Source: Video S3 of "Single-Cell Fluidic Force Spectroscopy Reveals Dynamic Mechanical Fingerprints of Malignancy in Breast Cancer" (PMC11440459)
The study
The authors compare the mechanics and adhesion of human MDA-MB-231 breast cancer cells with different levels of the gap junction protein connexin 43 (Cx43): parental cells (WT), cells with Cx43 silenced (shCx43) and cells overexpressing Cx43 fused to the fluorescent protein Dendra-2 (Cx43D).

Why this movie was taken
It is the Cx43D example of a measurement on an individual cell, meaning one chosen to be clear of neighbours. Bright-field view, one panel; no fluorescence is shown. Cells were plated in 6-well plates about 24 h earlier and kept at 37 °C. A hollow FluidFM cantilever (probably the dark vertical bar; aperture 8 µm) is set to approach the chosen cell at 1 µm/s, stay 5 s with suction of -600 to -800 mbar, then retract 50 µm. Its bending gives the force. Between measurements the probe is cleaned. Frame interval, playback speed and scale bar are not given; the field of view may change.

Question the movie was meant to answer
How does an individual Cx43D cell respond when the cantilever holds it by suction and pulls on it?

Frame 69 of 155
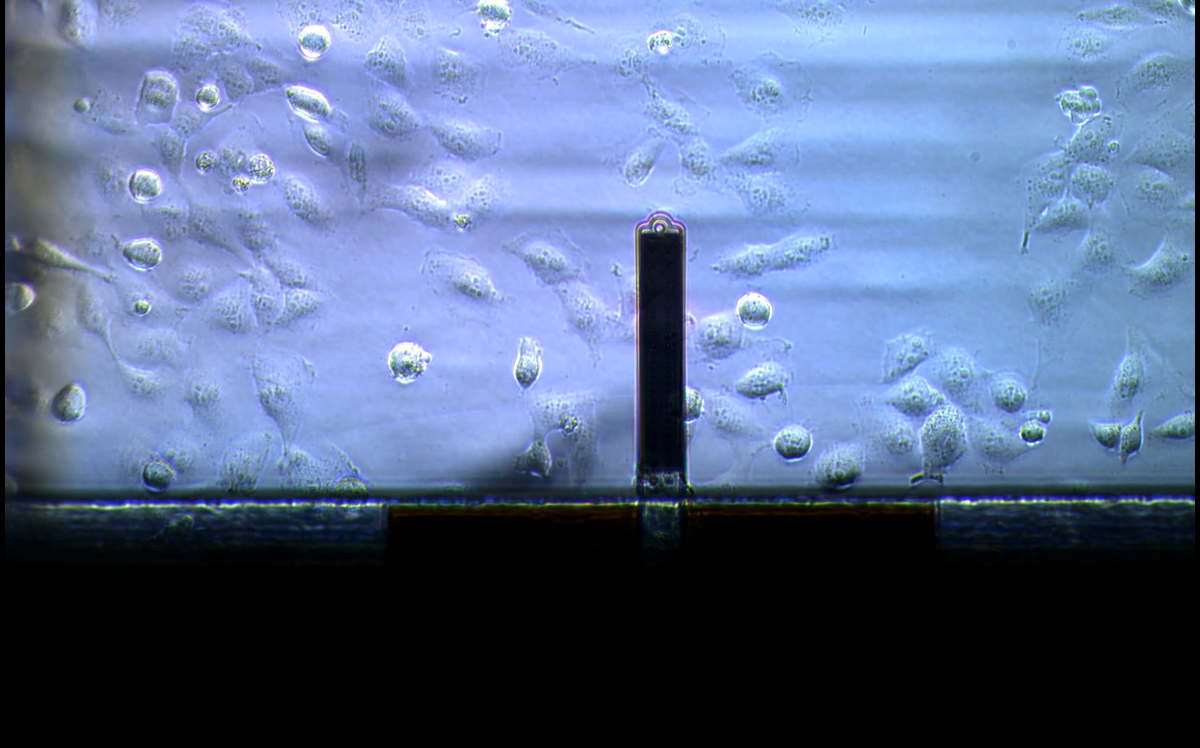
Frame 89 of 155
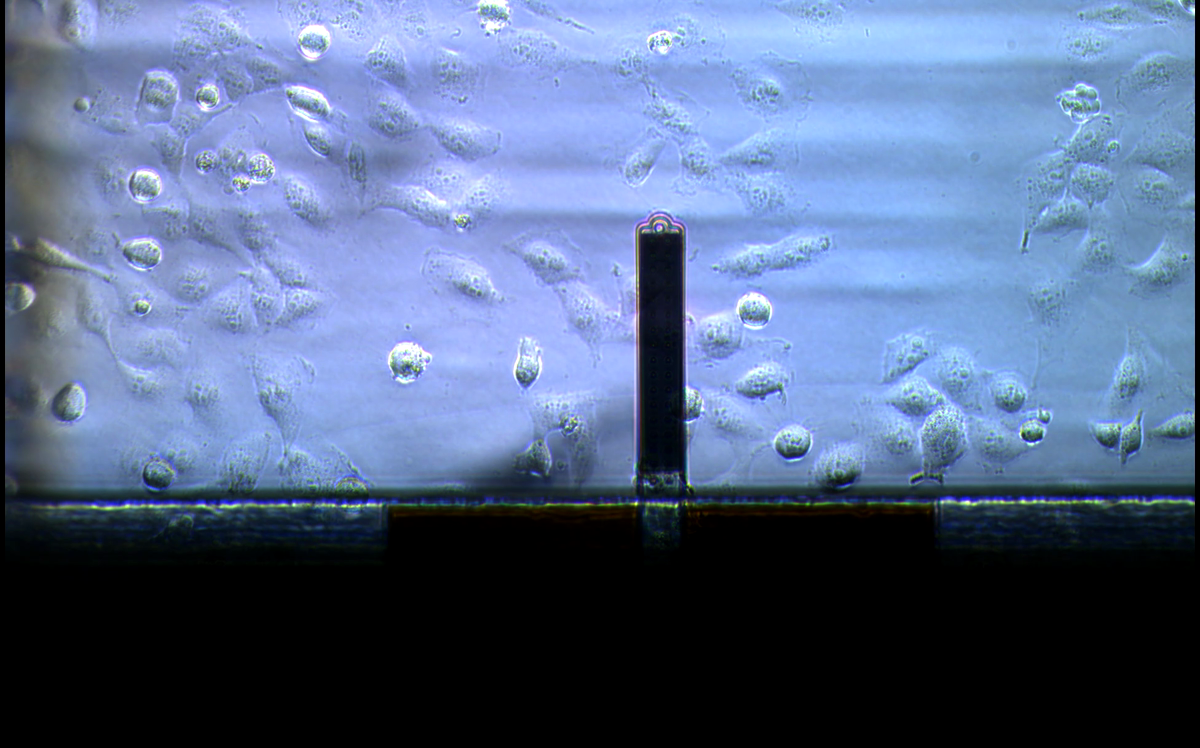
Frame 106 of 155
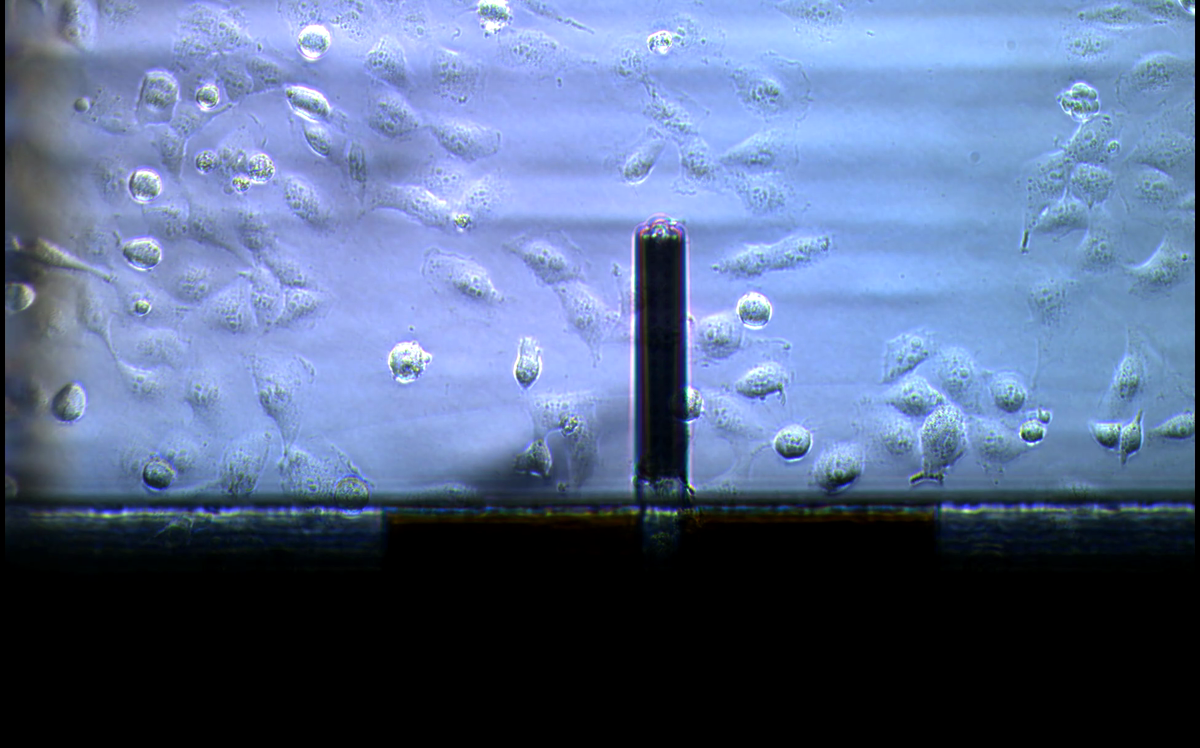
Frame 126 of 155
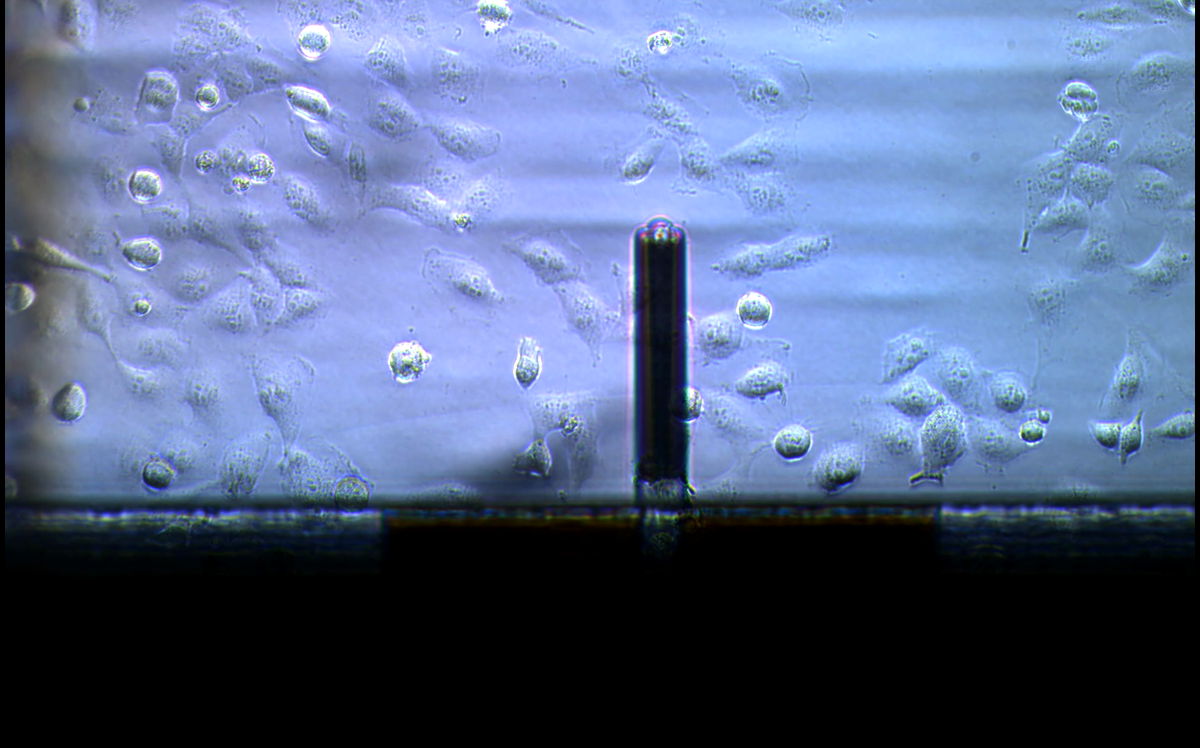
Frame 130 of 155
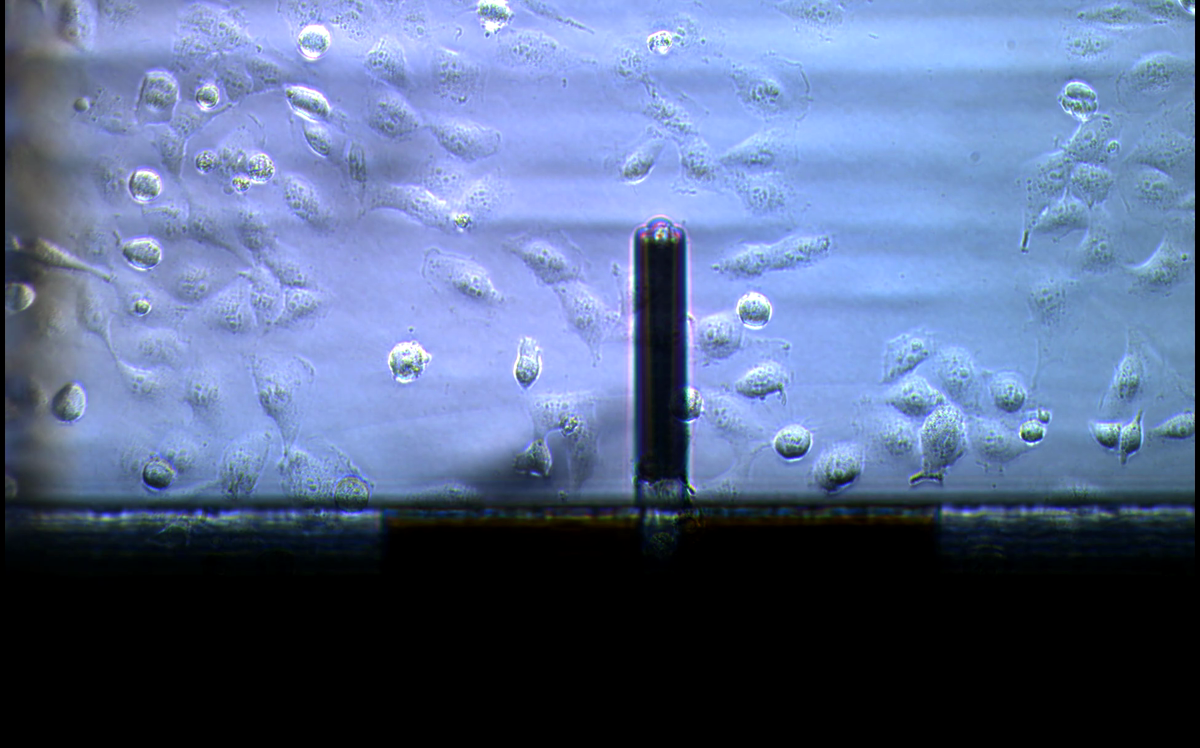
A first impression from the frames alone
A row of bead-like remnants beside the target stays still until the lift, then is reeled in with a trailing strand. Seen: the beads lie next to the compact target from frame 1. They keep their place through the dish move and the hold, and move only once the probe retracts. Strand and beads shorten together and vanish beneath the shaft; their old site later shows only a few specks. Inference: the beads were physically continuous with the cell, so part of the late work of detachment may come from breaking and hauling trailing fibres and not from the cell body's own adhesions. Known: retraction fibres of migrating cells can carry swellings (migrasomes) and can stay integrin-anchored. Debris stuck to a fibre looks the same in bright-field. If trailing structures differ with Cx43 level or migration history, they could confound comparison of detachment work between lines.

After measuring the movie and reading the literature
Edge strip of one lifted cell follows late
In one breast cancer cell lifted by a suction probe, a faint beaded strip near the cell's edge hardly moved while the cell body began to rise, then was drawn in a few frames later along with a strand, which fits the ordinary peeling of a spread cell from its centre outwards.

The count comes first: one cell, one lift, one fragment clearly followed. None of the five other movies opened shows the same event. The tests that would name the material (membrane, integrin or tetraspanin label) or give its force (a synchronised trace) cannot be run on these files.

What is seen is nevertheless real. The compact target has faint beaded fragments round it. The dish displacement places the cell under the aperture and one fragment just right of the lever. It keeps its place during the suction hold. The lift begins at frame 89. The image beside the cell body changes at 89-90; the fragment crosses threshold at 93 and half-maximum at 96. A strand appears at 94-95, reaches the fragment, and both shorten to the lever edge by 99-101. Of 116 features within 130 px, 106 stay put, and the old site later holds only specks.

Several results limit this. The fragment creeps about 0.7 px before its fast move. Near the tip only 2 of 5 control features pass, because a shadow moves there. The brightest bead cluster was hidden by the lever. A second fragment changes earlier than the first and hardly more than its blank patches. So I do not claim that the whole rim leaves last.

Physical linkage to the captured cell is well supported. That the row is the cell's own thin margin is my best reading, because fragments lie on several sides; migrasomes or adherent debris are not excluded. In S1 (WT) one process shortens from 18 to 2 px during the lift. In S2 (shCx43) a process tip moves 14 px but may already be off the dish. Neither tests the order, and Cx43 dependence is untested.

The source paper already draws the mechanism. Fig. S3 shows the body raised while peripheral strands still touch the dish, and Methods mention multiple rupture events. The individual-cell force curves have a tail after a peak near 5 um, but frame timing does not fit the stated 5 s pause, so the late move cannot be put on that curve. Earlier FluidFM work reports jumps or tethers in HeLa and grabs cells over the nucleus to avoid sequential ruptures.

What is left as new is one timed view of a known process. The proposed confound is open but narrow: the paper compares peak force, Dmax and their ratio, and I found no detachment work reported.

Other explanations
1. Migrasome-like swellings on retraction fibres: about 15%. For: beaded look, strand, specks left. Against: fragments on several sides, no migration seen; no label, so not excluded. 
2. Debris or matrix stuck to cell margin or fibre: about 15%. For: looks the same in bright-field; specks remain. Against: fragments lie as a broken arc; weak evidence. 
3. Loose debris moved by flow or suction: about 3%. Against: no shift during the suction hold, late start, strand contact, 106 of 116 features still. The S6 drifting clump may be out of focus or on the probe, so it is a poor positive control. 
4. Focus, shadow or lever-edge motion: about 2%. For: the shadow band and lever edge do move, and 3 of 5 controls within 60 px fail by f104. Against: those shifts are mostly <=1.4 px through f98, the row moves 6 px and is gone from its site in frames 142 and 155.

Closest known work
Nearest: PMC11440459 itself, Fig. S3 (opened): peripheral strands still attached as the body rises. Left as new: one timed example. 
PMC3527581 (opened, passages): FluidFM on HeLa, a representative curve with 24 um detachment distance and multiple events called jumps or tethers. Same: stepwise late detachment. Differs: force, with no rim image in the passages read. 
PMC9095720 (opened, passages): Fmax depends on where the cell is grabbed; nucleus chosen 'to eliminate sequential ruptures'. Same: sequential rupture as a confound. Differs: no visible structure. 
PMC6952389 (opened, passages): robotic FluidFM of cancer cells; no rim peeling in passages read. 
PMC5674152, PMC10397319, PMC9950420 (not opened, abstracts): migrasomes on retraction fibres. PMC12121739 (not opened, abstract): retraction-fibre adhesion in HeLa.

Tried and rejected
Upper-right fragment as second example: change barely above moving-shadow blanks and earlier than the row. Left-side bead control: patch shifts with margin or shadow. Shadow-band height gauge failed; holder-edge gauge jumps between edges at 59 and 94, so only start and end of lift are used. S1 left process stuck at crop limit (51 px) in the measure; S1 right process discarded after f97 (loose particle); S2 right-piece score rises as the piece visibly goes, so not specific. Row correlations after f98 lock onto the lever edge. My first title, that the outer rim peels after the body, claimed more than one fragment can show.

